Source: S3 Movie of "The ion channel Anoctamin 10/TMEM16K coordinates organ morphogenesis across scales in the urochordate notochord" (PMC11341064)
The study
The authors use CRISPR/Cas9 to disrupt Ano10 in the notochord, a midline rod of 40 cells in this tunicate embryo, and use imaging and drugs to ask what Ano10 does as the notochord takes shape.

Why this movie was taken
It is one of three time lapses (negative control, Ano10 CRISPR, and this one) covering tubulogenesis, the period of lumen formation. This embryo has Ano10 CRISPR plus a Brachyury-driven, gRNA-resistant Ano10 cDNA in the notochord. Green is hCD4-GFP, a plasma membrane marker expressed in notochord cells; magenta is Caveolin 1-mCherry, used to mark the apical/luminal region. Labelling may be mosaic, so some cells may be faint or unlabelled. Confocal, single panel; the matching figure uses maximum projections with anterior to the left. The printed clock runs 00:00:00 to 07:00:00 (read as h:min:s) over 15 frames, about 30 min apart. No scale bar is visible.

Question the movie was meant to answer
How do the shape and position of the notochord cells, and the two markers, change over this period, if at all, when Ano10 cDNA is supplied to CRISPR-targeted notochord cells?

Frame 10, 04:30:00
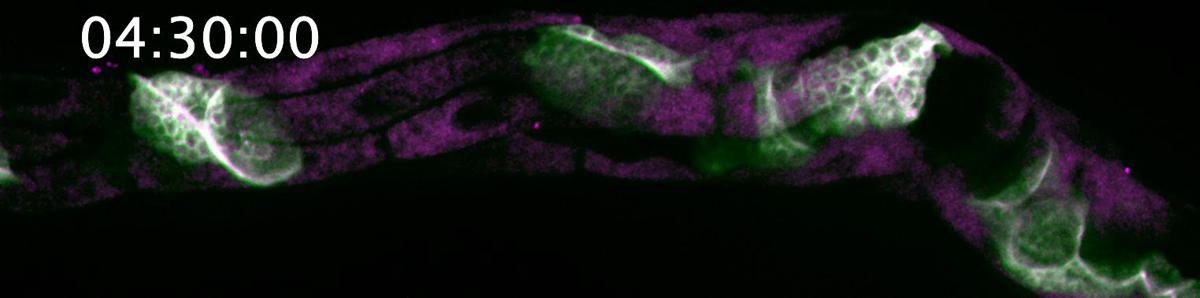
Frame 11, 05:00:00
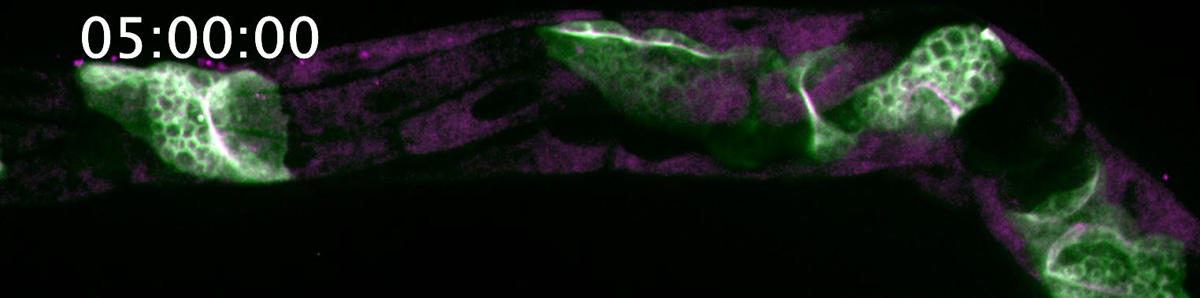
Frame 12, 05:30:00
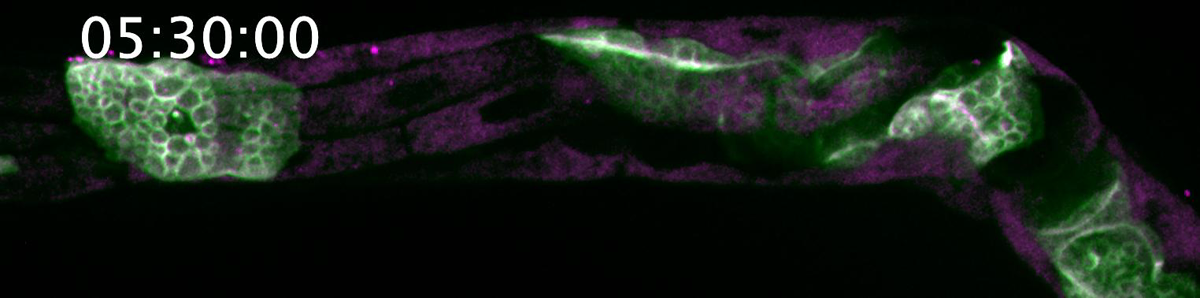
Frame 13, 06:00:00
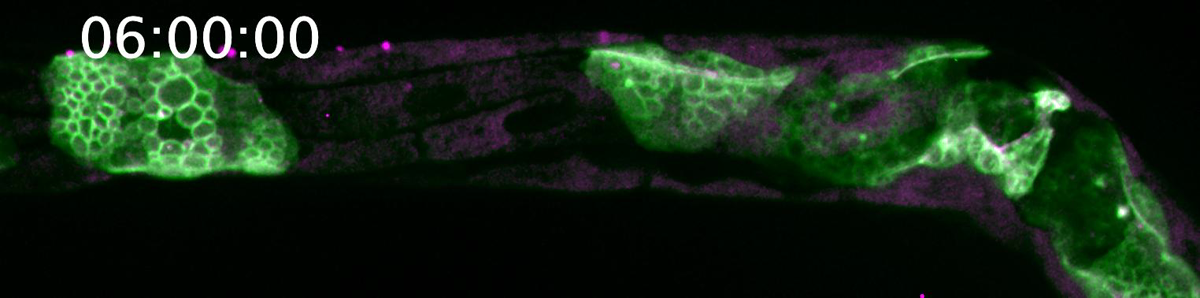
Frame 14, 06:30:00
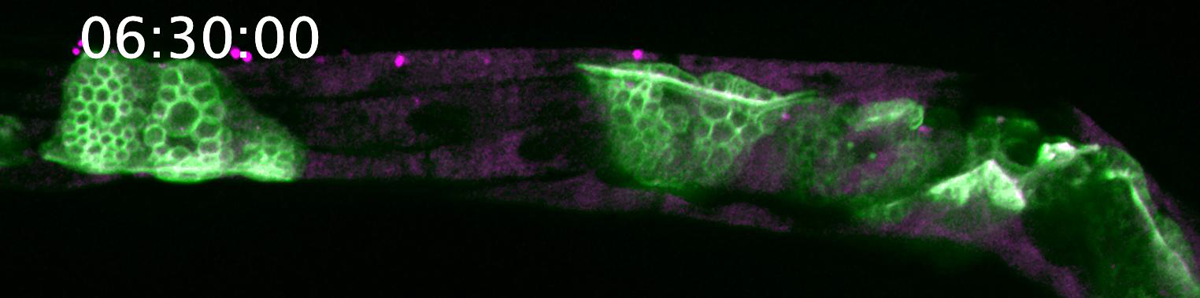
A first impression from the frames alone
Compartments are zoned by size: largest near the former partition, smallest in the anterior flange. Seen: from 05:30 to 06:30 the largest hCD4-GFP-outlined compartments lie in a band across the middle of the cell, about where the septum had been. The anterior flange is packed with much smaller ones. The notes describe larger compartments but not this zoning. Inference: compartments may fuse or swell next to the apical membrane as a fluid or membrane store, be excluded from crawling flanges by size, or simply be deeper and rounder where the cell body is thick. One very dark profile could be the nucleus.

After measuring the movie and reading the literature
One crawling notochord cell shows size-zoned bubbles
In one crawling sea-squirt notochord cell, at two time points half an hour apart, membrane-outlined bubbles in the middle had nearly twice the flat-image area of those in the front flange; the few other cells measured did not show this, and the cause is untested.

The deciding tests cannot be run on this movie: bubble volumes and cell thickness from z-stacks, markers for nucleus, yolk and lysosomes, and repeats in many cells. What follows is one cell seen in flat projections.

As the Ciona notochord becomes a tube, its cells flatten and crawl along the wall. In this rescue embryo the most anterior labelled cell opens into a sheet filled with bubbles outlined by the membrane marker hCD4-GFP. The first reader said the bubbles are large in the middle and small in the anterior flange.

That is seen in 1 of about 4 cells measured, and in 2 of the 4 frames named. Median projected areas, anterior against middle, were 134 and 236 px2 at 06:00 and 130 and 254 px2 at 06:30. This survives removal of the largest profile and ten segmentation settings. At 05:30 the result depends on settings, and at 05:00 it cannot be read. Bubbles in the posterior flange look small too, but too few were measured (not significant). The band lies beside the last septum position.

Several measurements go against a general rule. In negative-control cells 0 of 6 cell-frames gave a clear gradient, and one showed larger bubbles farther from the presumed nucleus; the second cell of this movie gave none in 3 frames. Few bubbles could be segmented, so these are weak negatives. DMSO cells look mixed by eye. CRISPR, NPPB and NS3728 movies cannot test it. A CRISPR cell in Fig 8D seems to have large rings in an extension.

The bubbles occur in control and DMSO embryos, so they need no Ano10 manipulation. An untested but simple account is geometry: a thick cell body holds the nucleus and the largest bubbles, and the thin flange, mostly empty at 05:00 and filled by 05:30, receives small ones. Distance from the flat cell edge does not predict size, which does not help this account. Larger profiles also have darker interiors, so depth in the projection may contribute. Swelling or fusion near the apical membrane was not tracked; the Caveolin channel shows the same rings as green. The dark gap or the largest ring could be the nucleus; Fig 8A shows a similar ring in the cell body.

The paper shows this cell in Fig 3C without comment on its bubbles, and its searched text has no size map. The nearest paper opened (PMC7661463) describes vesicles moving to the apical membrane. What is left as new is one cell's size difference.

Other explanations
1. Chance clustering in one cell (about 25%). For: 1 of about 4 cells; second cell of this movie rho -0.29, -0.01, +0.20, none significant. Against: persists over two frames and all settings.

2. Swelling or fusion near the apical membrane as a store (about 10%). For: middle median 166, 236, 254 while anterior stays 118, 134, 130. Against: no fusion tracked at 30 min steps; different profiles pass the filter in each frame; the Caveolin channel shows the same rings as green, and no strong apical line is left in the band; frames 11-12 carry little or no gradient.

3. Projection or depth effect (about 20%). For: only maximum projections; larger profiles have darker interiors (rho about -0.6). Against: rim brightness is equal in both zones in frames 13-14 (about 200), so simple defocus is not enough.

4. The nucleus counted as the largest compartment: possible for one profile; the difference survives its removal.

5. A second overlapping labelled cell: unlikely, one labelled cell is seen there earlier, but not excluded.

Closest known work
Nearest opened: PMC7661463 (passages): review of ascidian notochord polarity. Says vesicles are transported to the apical domain to supply membrane during lumen expansion, and that cells then crawl bidirectionally. Same: cell type, stage, membrane-supply idea. Left as new: only the size difference between middle and anterior flange in one crawling cell.
PMC11341064 (source; opened): cell body versus extension domains; no compartment sizes.
PMC10007804 (opened, passages): endocytosis needed for Ciona lumen expansion; no size zoning in those passages.
PMC13042197 (opened, passages): its abstract reports basal membrane internalised and moved to the apical lumen; the passages returned did not address compartment size.
PMC10014252 and PMC7307772 (not opened; abstract openings): Rab1A trafficking in the Ciona lumen; caveolin-1-labelled vacuoles in endothelial tubes.
Six searches found no size zoning in ascidian notochord cells. Dong 2009 and 2011, the most likely place for it, were not opened.

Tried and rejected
Defocus alone: rims equally bright in frames 13-14. One giant profile driving the result: survives removal. Segmentation tuning: frames 13-14 hold, frame 12 does not. Edge distance as predictor: no relation. Rule across cells: 0 of 6 control cell-frames and 0 of 3 frames of the second cell clear, with few compartments and low power. Band on the former septum: beside it instead. Zoning at both ends: posterior not significant. Ano10 or rescue effect: compartments also occur in control and DMSO embryos, so no such claim.

